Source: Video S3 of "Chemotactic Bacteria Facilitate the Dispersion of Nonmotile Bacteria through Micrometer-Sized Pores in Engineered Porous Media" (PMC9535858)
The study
The authors mix a swimming, chemotactic bacterium, Pseudomonas putida G7, with pollutant-degrading bacteria that do not swim, and examine how the cells move in open suspension, through membrane pores and along narrow channels, with or without a chemical attractant.

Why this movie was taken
It is the microscope view of a mixed suspension of P. putida G7 and nonmotile Mycobacterium gilvum VM552 (1:1) in a PDMS-on-glass array of parallel channels, each 20 µm wide, 35 µm high and 2.2 mm long. Cells were loaded in the inlet well; the attractant GABA (100 mM) was placed in the outlet well. Videos were taken on an inverted phase-contrast microscope with a colour camera; no fluorescent marker is described for this movie. Mean cell sizes were about 4.2 x 1.1 µm (P. putida) and 3.9 x 2.2 µm (M. gilvum). Single view, no labels, clock or scale bar; the outlet direction and frame interval are not stated. A companion movie shows M. gilvum alone.

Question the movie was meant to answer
How do the individual cells, particularly the nonmotile ones, behave inside the channels when both species are present?

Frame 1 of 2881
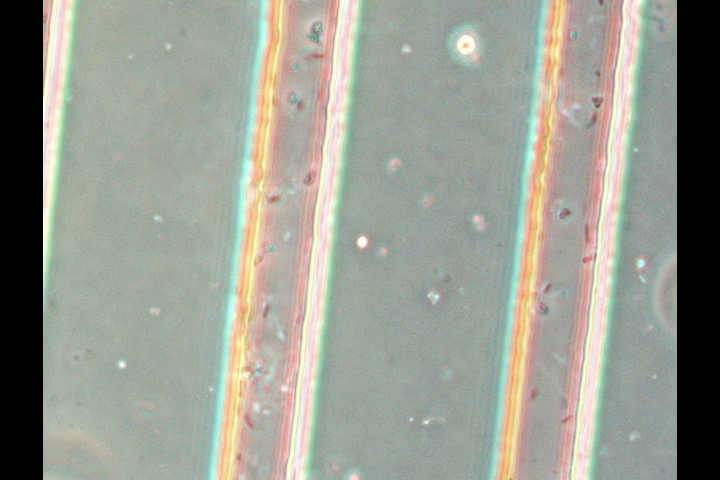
The bacteria here share a confined swimming space: two PDMS channels, each only about five P. putida body lengths wide, hold rod-shaped cells scattered along their length, some alone and some in small clusters. P. putida is known from other work to swim with a tuft of flagella at one pole, driven by rotary motors; chemoreceptors sensing attractants such as GABA bias how often it changes direction, so it drifts up a gradient. M. gilvum has no flagella, and its waxy, mycolic-acid-rich envelope tends to make mycobacteria clump and stick to surfaces. Alone, it should move only by Brownian jitter, sedimentation or bulk flow. The experiment asks whether swimmers change that, by stirring the fluid, colliding with the nonmotile cells or carrying them along.

At this moment both channels are already populated but sparse, with several cells lying close to the walls and others in mid-channel. The slender rods are plausible P. putida and the stouter bodies and clumps plausible M. gilvum, but without a label shape alone is not decisive. Paler bodies are probably cells at other depths in the 35 µm channel. One frame cannot show which cells swim, adhere or drift, nor which way the GABA gradient runs.

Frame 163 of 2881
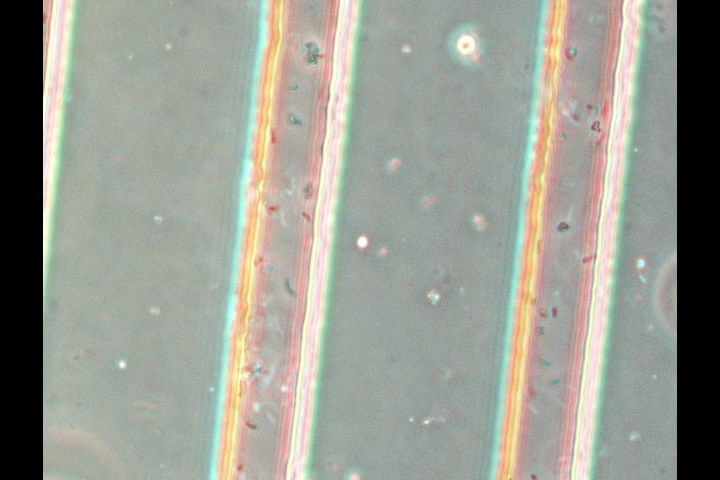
The mixed population now separates by behaviour into fast movers, slow drifters and stuck cells. Slender rods keep appearing at new positions and orientations, in both directions along the channel, which fits P. putida swimming on its flagella. The compact bodies and clumps, plausibly M. gilvum, stay recognisable and creep in the same direction along both channels, covering roughly 3-8 µm, while a rod on the wall and some wall-side clusters do not move, probably because they adhere.

Net displacement in one shared direction is not what Brownian jitter alone would give. A weak bulk flow through both channels is the simplest explanation, but swimmers visibly modulate it. A compact mid-channel body stands still while a rod climbs upstream beside it, almost touching, and slips about 2 µm downstream within some 20 frames once the rod has passed. The three-lobed clump near the wall also steps about 3 µm and turns as rods that flanked it leave. A body farther along the same channel shows no such step, so a surge of the whole channel is unlikely; backward-driven fluid from the flagella or brief contact is the probable cause. Whether the drift leads toward GABA remains unknown.

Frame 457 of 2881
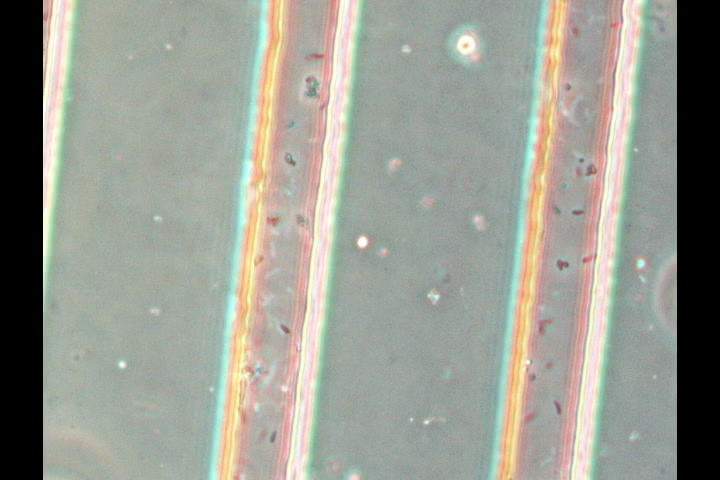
A slow, shared transport is carrying the nonmotile-looking cells along both channels, and a swimmer now visibly interrupts it. The compact bodies and clumps, plausibly M. gilvum, advance another 10-14 µm or so in the same direction as before. Small bodies and the large multicell clump travel similar distances, which supports weak bulk flow as the background.

In the other channel a slender rod, probably P. putida, comes alongside a compact mid-channel body around frame 300. The two move upstream together by about 1-1.5 µm; then, as the rod swims off, the body springs about 4 µm downstream in some 15 frames, much faster than the drift of its neighbours. Contact or hydrodynamic drag could carry the body along, and the fluid a pushing flagellar bundle drives backward would send it the other way. The kick ends when the swimmer leaves. Two rods near the mid-channel clump in the large clump's channel, by contrast, separate from it without changing its pace, so not every encounter moves the target.

Adhesion holds other cells back: wall-side rods stay fixed while the large clump slides past one of them, and one cluster near a wall creeps only about 4 µm, perhaps because slower near-wall fluid or intermittent contact restrains it.

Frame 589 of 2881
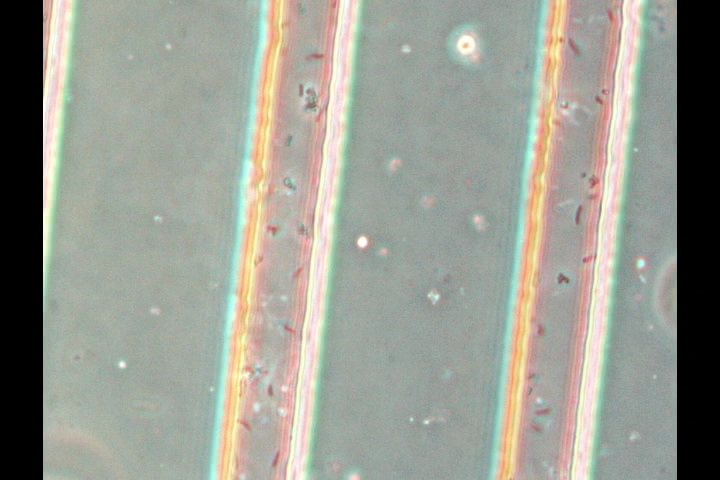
The drift continues at about its earlier pace, but the nonmotile-looking cells now separate more clearly by speed. A small mid-channel clump, plausibly M. gilvum, advances about 7 µm, roughly twice as far as the large clump nearer the wall and the wall-side clusters (3-4 µm). This refines the earlier impression that sizes travel alike: position in a flow profile, fastest at the centre and slowest near surfaces, probably matters more than size. In the other channel, however, a mid-channel clump gains only about 4 µm; it may lie nearer the floor or roof, since depth is not resolved.

Slender rods, probably swimming P. putida, pass close to the small clump, and one seems briefly to touch it. The clump turns but neither jumps nor accelerates, so these encounters may reorient it without measurably propelling it. A rod now flanks the large clump, with no extra advance. Cells attached at the walls stay put against the flow, which still cannot be linked to the GABA side.

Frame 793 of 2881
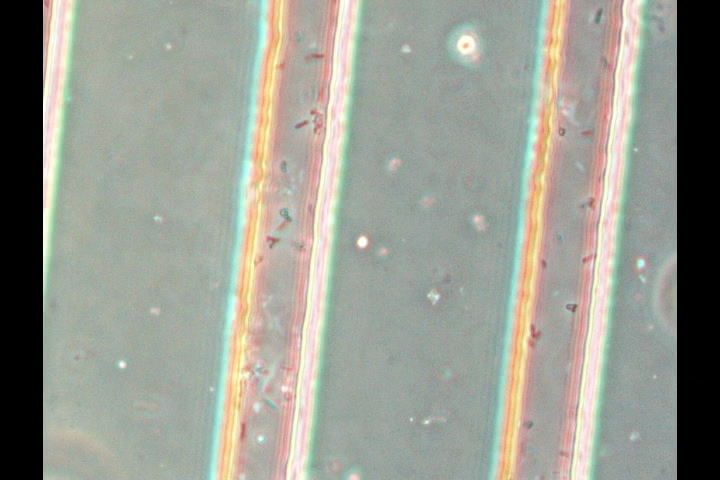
The shared drift goes on without a surge, still pointing to weak flow through both channels. The small mid-channel clump, plausibly *M. gilvum*, travels about 8-9 µm, a compact cell behind it about 7-8 µm and the large clump near the wall about 6 µm, while the slowest wall-side cluster gains only about 3 µm and attached rods stay put. The mid-channel clump in the other channel now matches the fastest, so its earlier lag was not fixed; it may have shifted to faster fluid at another depth, though it also moves toward a wall.

Around the large clump, slender rods, probably *P. putida*, come close, and one seems to linger beside it while turning. The clump rotates or loosens, showing splayed rods where it looked compact, yet keeps its steady pace. Contact, shear or a tilt in depth could explain this. Prolonged proximity thus still gives no sign of towing, although gentle stirring by swimmers could contribute to the drift.

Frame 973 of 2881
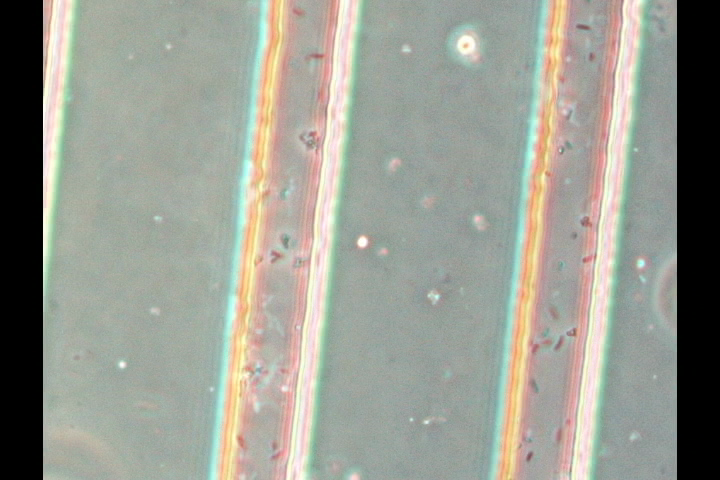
The nonmotile-looking cells are still carried steadily in one direction, with the speed differences expected of weak channel flow. The small mid-channel clump and the compact cell behind it, plausibly M. gilvum, each advance about 8 µm, as does a compact body in the other channel. The large clump near the wall gains about 6 µm and most wall-side clusters 4-5 µm, while attached rods remain fixed.

The large clump again looks compact and rounded, so its splayed appearance earlier was probably rotation, or a passing rod lying against it, rather than lasting break-up. Its members seem to stay bound, consistent with the sticky mycobacterial envelope.

Slender rods, probably P. putida, appear beside the compact mid-channel cell in several successive views, one close enough to touch, yet that cell neither speeds up nor shifts sideways noticeably. In the other channel an encounter does move its target: a rod runs down the wall into the drifting compact body, slides round it and goes on, and the body turns and advances about 2 µm in some 15 frames while its neighbours keep their slow pace. This is a short push superimposed on the drift, not sustained towing.

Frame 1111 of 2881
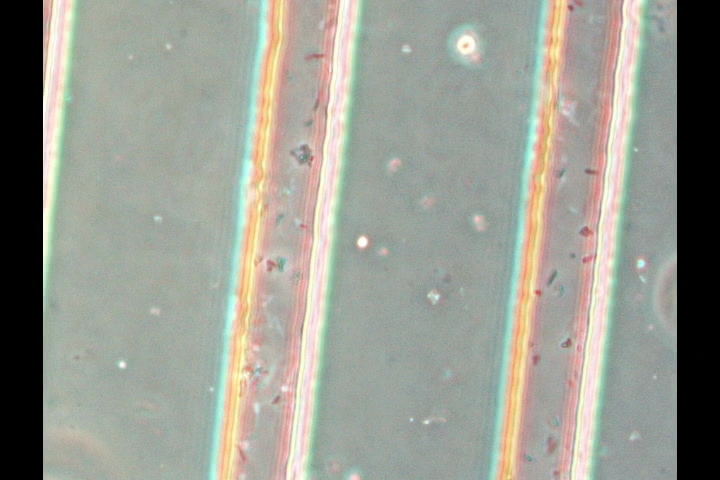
The shear in the weak flow is now bringing drifting cells alongside one another. The small mid-channel clump, plausibly M. gilvum, advances about 7-8 µm and draws level with a V-shaped pair that gains only 3-4 µm. Such overtaking is one way sticky mycobacteria could meet without swimming, but the two differ in phase contrast and may lie at different depths, so touching or joining is not established. Compact bodies in both channels cover 7-8 µm, slower cells near the walls 3-5 µm, and attached rods stay put.

The large clump keeps its pace, about 5 µm, while turning and edging 1-2 µm away from the wall. Slender rods, probably P. putida, lie against it on two occasions, on different sides, then leave without a visible jump. The sideways shift could come from rotation, wall interaction or gentle pushes. Another rod, if correctly followed, moves the same way about three times faster than the clumps, as slow swimming with the flow would allow.

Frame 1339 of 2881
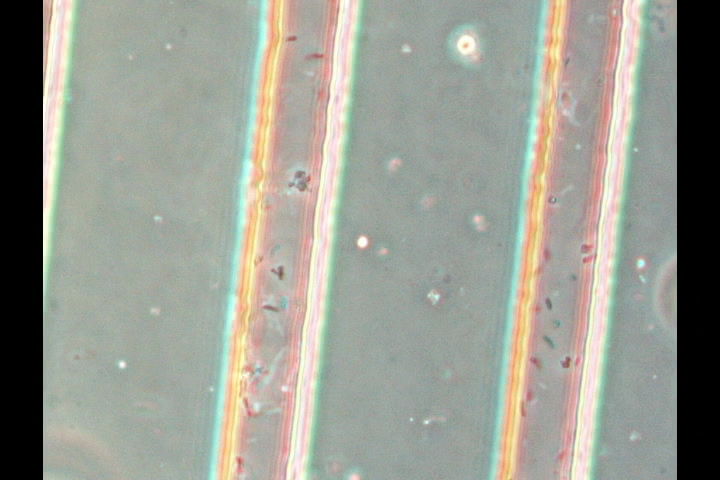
The sticky-looking cells meet in the shear but do not join: the small mid-channel clump, plausibly M. gilvum, passes the V-shaped pair and pulls ahead. It covers about 12-13 µm while the pair gains only about 3 µm, so their earlier closeness was a passing encounter or an overlap at different depths. The compact cell behind advances about 11 µm and the large clump about 9 µm without opening up, still consistent with weak flow.

The V-shaped pair turns and shifts 2-3 µm toward mid-channel. A slender rod, probably P. putida, lies beside it around that time and then leaves. A swimmer's push could explain this shift, but so could rotation in shear or Brownian motion.

In the other channel, a rod comes up against a compact mid-channel body and crosses beside it around frames 1126-1150. The body turns and moves about 3-4 µm downstream in some 30 frames, having barely moved just before and pausing just after, so this swimmer probably pushed it. A wall-side compact body there drifts 5-6 µm until it lies close to an attached rod. Such fixed cells could catch drifting ones, but adhesion is not yet shown.

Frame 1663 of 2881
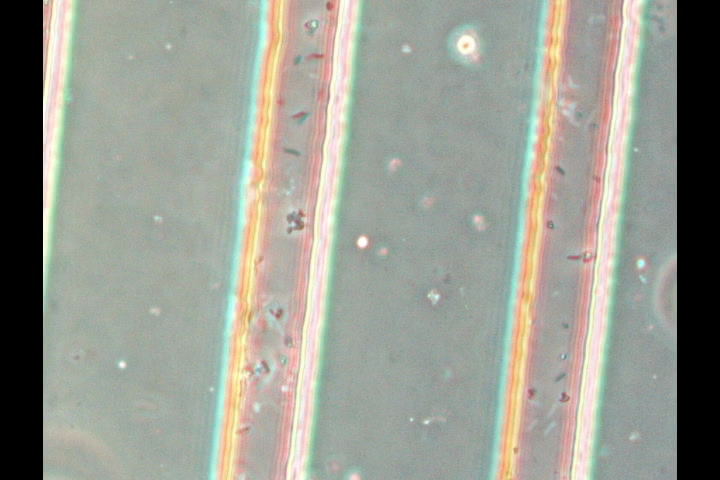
The slow one-way transport continues, and one cell pair now shows how much its speed can change. The V-shaped pair, plausibly M. gilvum, creeps at first, then picks up and holds a faster pace, gaining about 13 µm in all and matching the large clump's 12-13 µm. My earlier remark that it gained no lasting speed therefore needs amending: after shifting toward mid-channel it probably entered faster fluid. A rod had been near it before that shift, so a nudge across flow layers is possible, but rotation or a depth change would do the same.

The small clump ahead keeps its lead, covering about 18 µm. A slender rod behind the large clump slips sideways while drifting downstream at a similar pace, so slender rods are not always fast.

In the other channel, the compact wall-side body advances only about 2 µm and overlaps an attached rod. This lag suggests capture, though overlap at different depths remains possible.

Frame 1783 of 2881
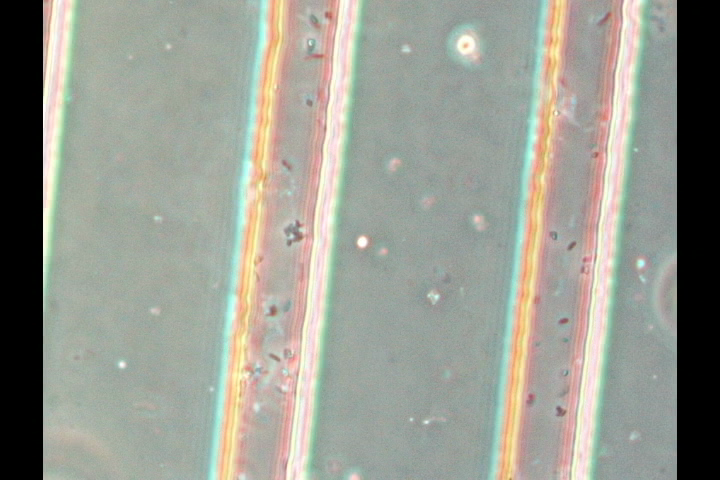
Attachment now looks like a reversible brake on the flow-carried cells. In the channel where capture seemed likely, the compact wall-side body, plausibly M. gilvum, lingers over the attached rod and then slides about 4 µm past it, while the rod stays behind. That argues against firm capture; brief contact, or overlap at different depths, fits better. A slender rod comes close before it pulls away, so a nudge is possible but unproven.

The opposite happens to the V-shaped pair, downstream of the large clump. After drifting since the start it stops beside fixed pale material, as a tethered body would, and turns there. The large clump gains 3-4 µm and other compact bodies mostly 3-6 µm, so the flow has not stopped. Around frames 1716-1736 a slender rod, probably P. putida, slides out from under the pair and leaves downstream, while the pair steps 1-2 µm upstream and stays there. A kick from the departing swimmer would explain this, since bodies nearby do not step with it, but it does not free the pair.

Other rods pass the large clump, which shows no jump.

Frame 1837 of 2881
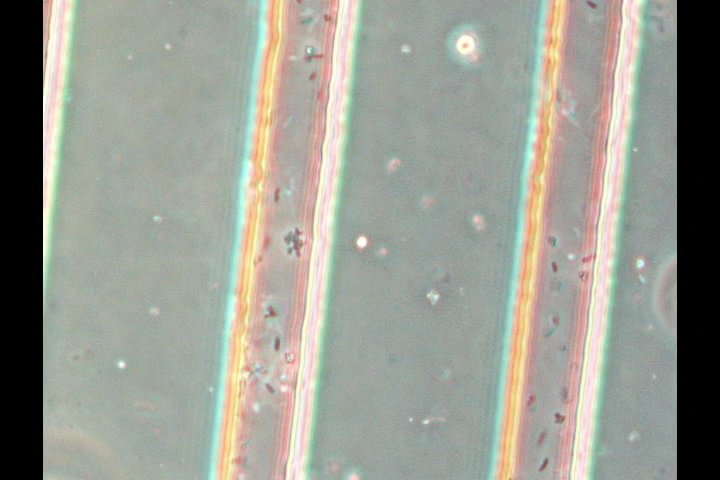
Slender rods, probably swimming P. putida, now show motion that the flow cannot explain: some travel upstream. In the clump-bearing channel, one cell moves steadily about 7 µm against the shared drift, while another goes roughly 13 µm downstream past the stalled clump and then backs up about 3 µm, as a reversal of the flagellar motor would produce. Swimming both ways also shows that a cell's direction here cannot by itself reveal where the GABA lies.

A third rod advances about 5 µm upstream along the wall and ends lying against the large clump, plausibly M. gilvum. This is the clearest head-on meeting so far, yet the clump still drifts about 2-3 µm downstream, neither pushed back nor visibly broken. The rod may have attached or may lie at another depth.

Other compact bodies gain about 2 µm, one coming up to an attached rod. The small stalled clump turns without advancing, which supports tethering.

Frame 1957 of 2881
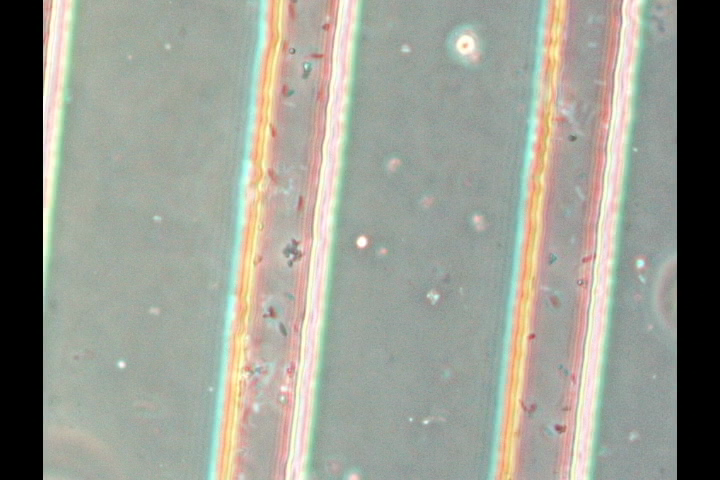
Swimming cells here make contact and leave while the nonmotile-looking cells keep the pace of the weak flow. A slender rod, probably P. putida, lies against the upstream edge of the large clump, plausibly M. gilvum, then moves several µm upstream along the wall. The clump does not follow: it turns, looks more splayed and still drifts 3-4 µm downstream. If this rod is the one I saw arrive, the possible attachment in my previous note was only brief contact.

The stalled clump meets a stronger test. A rod downstream hovers in place, which in this flow requires swimming, then appears to advance and overlap it before a rod lies behind it again. The clump stays put, supporting tethering, although different rods or depths could be involved.

Other compact bodies gain about 2-5 µm. The one that had come up to an attached rod slides past it, again showing no lasting capture.

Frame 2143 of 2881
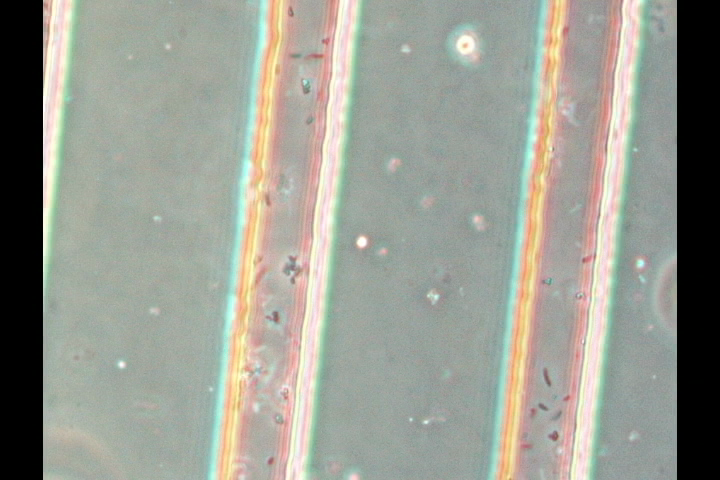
The weak flow keeps carrying the nonmotile-looking cells at an almost unchanged pace, while swimmers gather around some of them without visibly towing them. The large clump, plausibly M. gilvum, turns and advances about 5-6 µm, and the compact body well behind it matches that. In the other channel, one mid-channel body gains about 7-8 µm and a wall-side body 4-5 µm, while an attached rod stays fixed.

Several slender rods, probably P. putida, end up around the wall-side clump in this other channel, yet that clump only turns and creeps 2-3 µm. Local crowding therefore brings no obvious transport; the rods may be gathering by chance, by swimming along the wall or by chemotaxis, which this view cannot separate.

The stalled clump turns and shifts only about 2 µm after the nearby rod leaves, so it still behaves as if loosely held. Upstream of the large clump, a rod appears to move against the flow and fade, probably swimming to another depth.

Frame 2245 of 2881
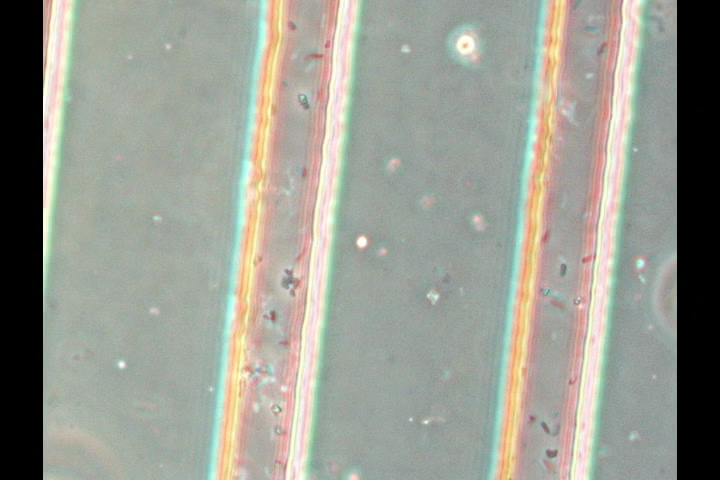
Swimmers keep colliding with the flow-carried cells, and one collision in the other channel clearly moves its target. There, two slender rods, probably P. putida, one unusually long, run downstream onto a compact clump, plausibly M. gilvum, and press against it. The clump, which had stood still, turns and slides about 4 µm downstream in some 30 frames, then stops or edges slightly back when the rods disperse, while its near neighbours hardly shift. A mechanical push is the simplest reading, with fluid driven by the rods a possible contribution, and it accounts for most of the roughly 5 µm that clump gains here. Other compact bodies in that channel gain 2-4 µm.

The large clump behaves differently. Rods converge on it; one lies against its side, then a rod runs along its wall-facing edge and ends up separated on the upstream side. It turns but drifts about 4 µm downstream without a jump, close to the 4-5 µm covered by the compact body well behind it, so its greater drag or a glancing contact may blunt the push. The stalled V-shaped pair still does not advance.

A rod upstream of the pushed clump shifts slightly against the flow, as swimming would allow.

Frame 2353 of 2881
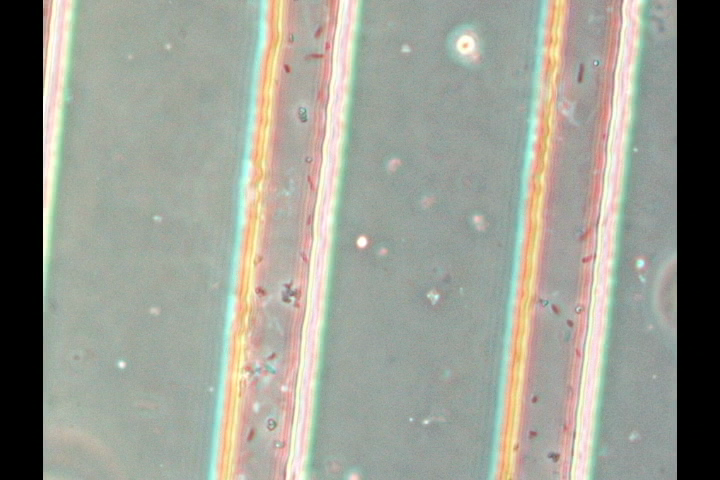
A swimmer now visibly drags the large clump, plausibly M. gilvum, against the flow for a moment. Around frame 2286 a slender rod, probably P. putida, runs into it from the downstream side, passes under or through it and leaves on the upstream side. The clump turns and shifts about 2 µm upstream as the rod goes through, then springs 2-3 µm back downstream within about 10-15 frames of its departure, ending on its old course with a gain of about 4 µm. Other drifting bodies in this channel keep their pace meanwhile, so the flow did not reverse.

The stalled V-shaped pair also leaves its place, and in the upstream direction. It edges along at first, then climbs quickly, about 6 µm in some 35 frames and about 8 µm in all, turning and shifting 3-4 µm toward the wall until it is level with the clump. Passive drift cannot explain this. Because this pair drifted with the flow for so long, it is unlikely to be a free swimmer; M. gilvum with an attached or unresolved P. putida fits better. No separate carrier can be picked out, and local return flow near the wall remains possible, so this is a strong candidate for transport by a swimmer, not proof.

In the other channel, small wall-side bodies gain about 3 µm and a clump farther downstream barely 1 µm, after the rods beside it leave.

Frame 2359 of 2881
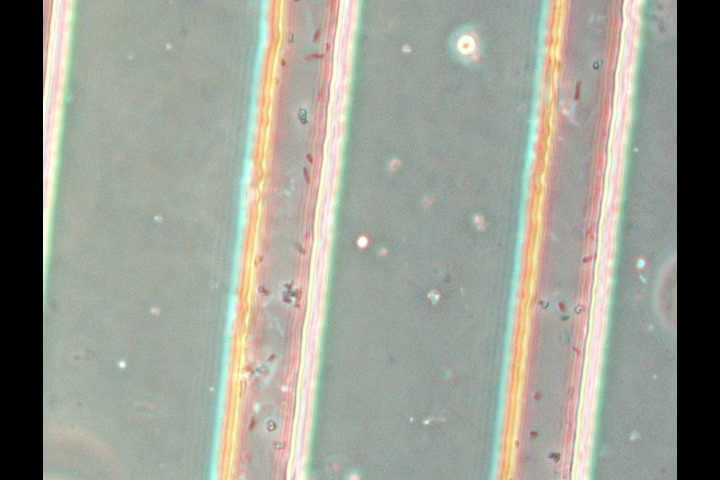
Over this very short interval, swimming separates clearly from passive transport. A slender rod in mid-channel, probably P. putida, advances about 3-4 µm downstream while a compact body just behind it, plausibly M. gilvum, gains less than 1 µm. In the clump-bearing channel, one rod near the wall climbs about 2 µm upstream; another near that wall seems to pass it heading downstream. Flow alone cannot drive such opposite movements so close together, whereas flagellar motors can.

The V-shaped pair that had climbed upstream now stays level with the large clump and shifts only about 1 µm toward mid-channel, so whatever drove it has stopped for now.

In the other channel, two rods converge between two compact bodies, moving about 2 µm. The compact bodies barely shift, so crowding by swimmers produces no visible immediate push. The large clump also drifts less than 1 µm.

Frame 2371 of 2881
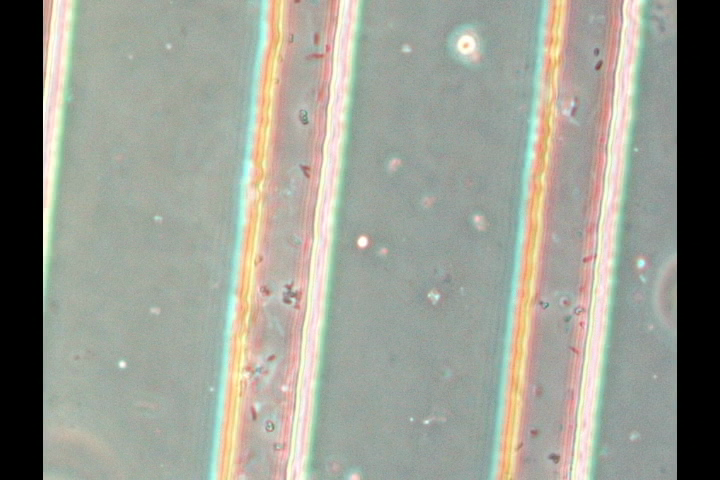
The swimmers meet and part within moments, while the flow-carried cells barely move. In the clump-bearing channel, two slender rods near the wall, probably P. putida, close on each other: the upstream one advances about 3 µm and the other backs up about 1 µm, until they touch or overlap in a V. In the other channel, the two rods that had converged between the compact bodies now separate. One moves about 2 µm upstream and blurs, probably swimming to another depth, yet the bodies beside it hold position. A mid-channel rod runs another 7 µm downstream, toward pale material at the wall.

The compact body upstream of it, plausibly M. gilvum, now appears as two dark bodies about 5 µm apart. A swimmer crossing it could explain this, as could displacement or separation of a pair, and identity is lost in the overlap.

The large clump stays almost still. The V-shaped pair level with it shifts only about 1 µm toward mid-channel, so its earlier upstream run remains unexplained.

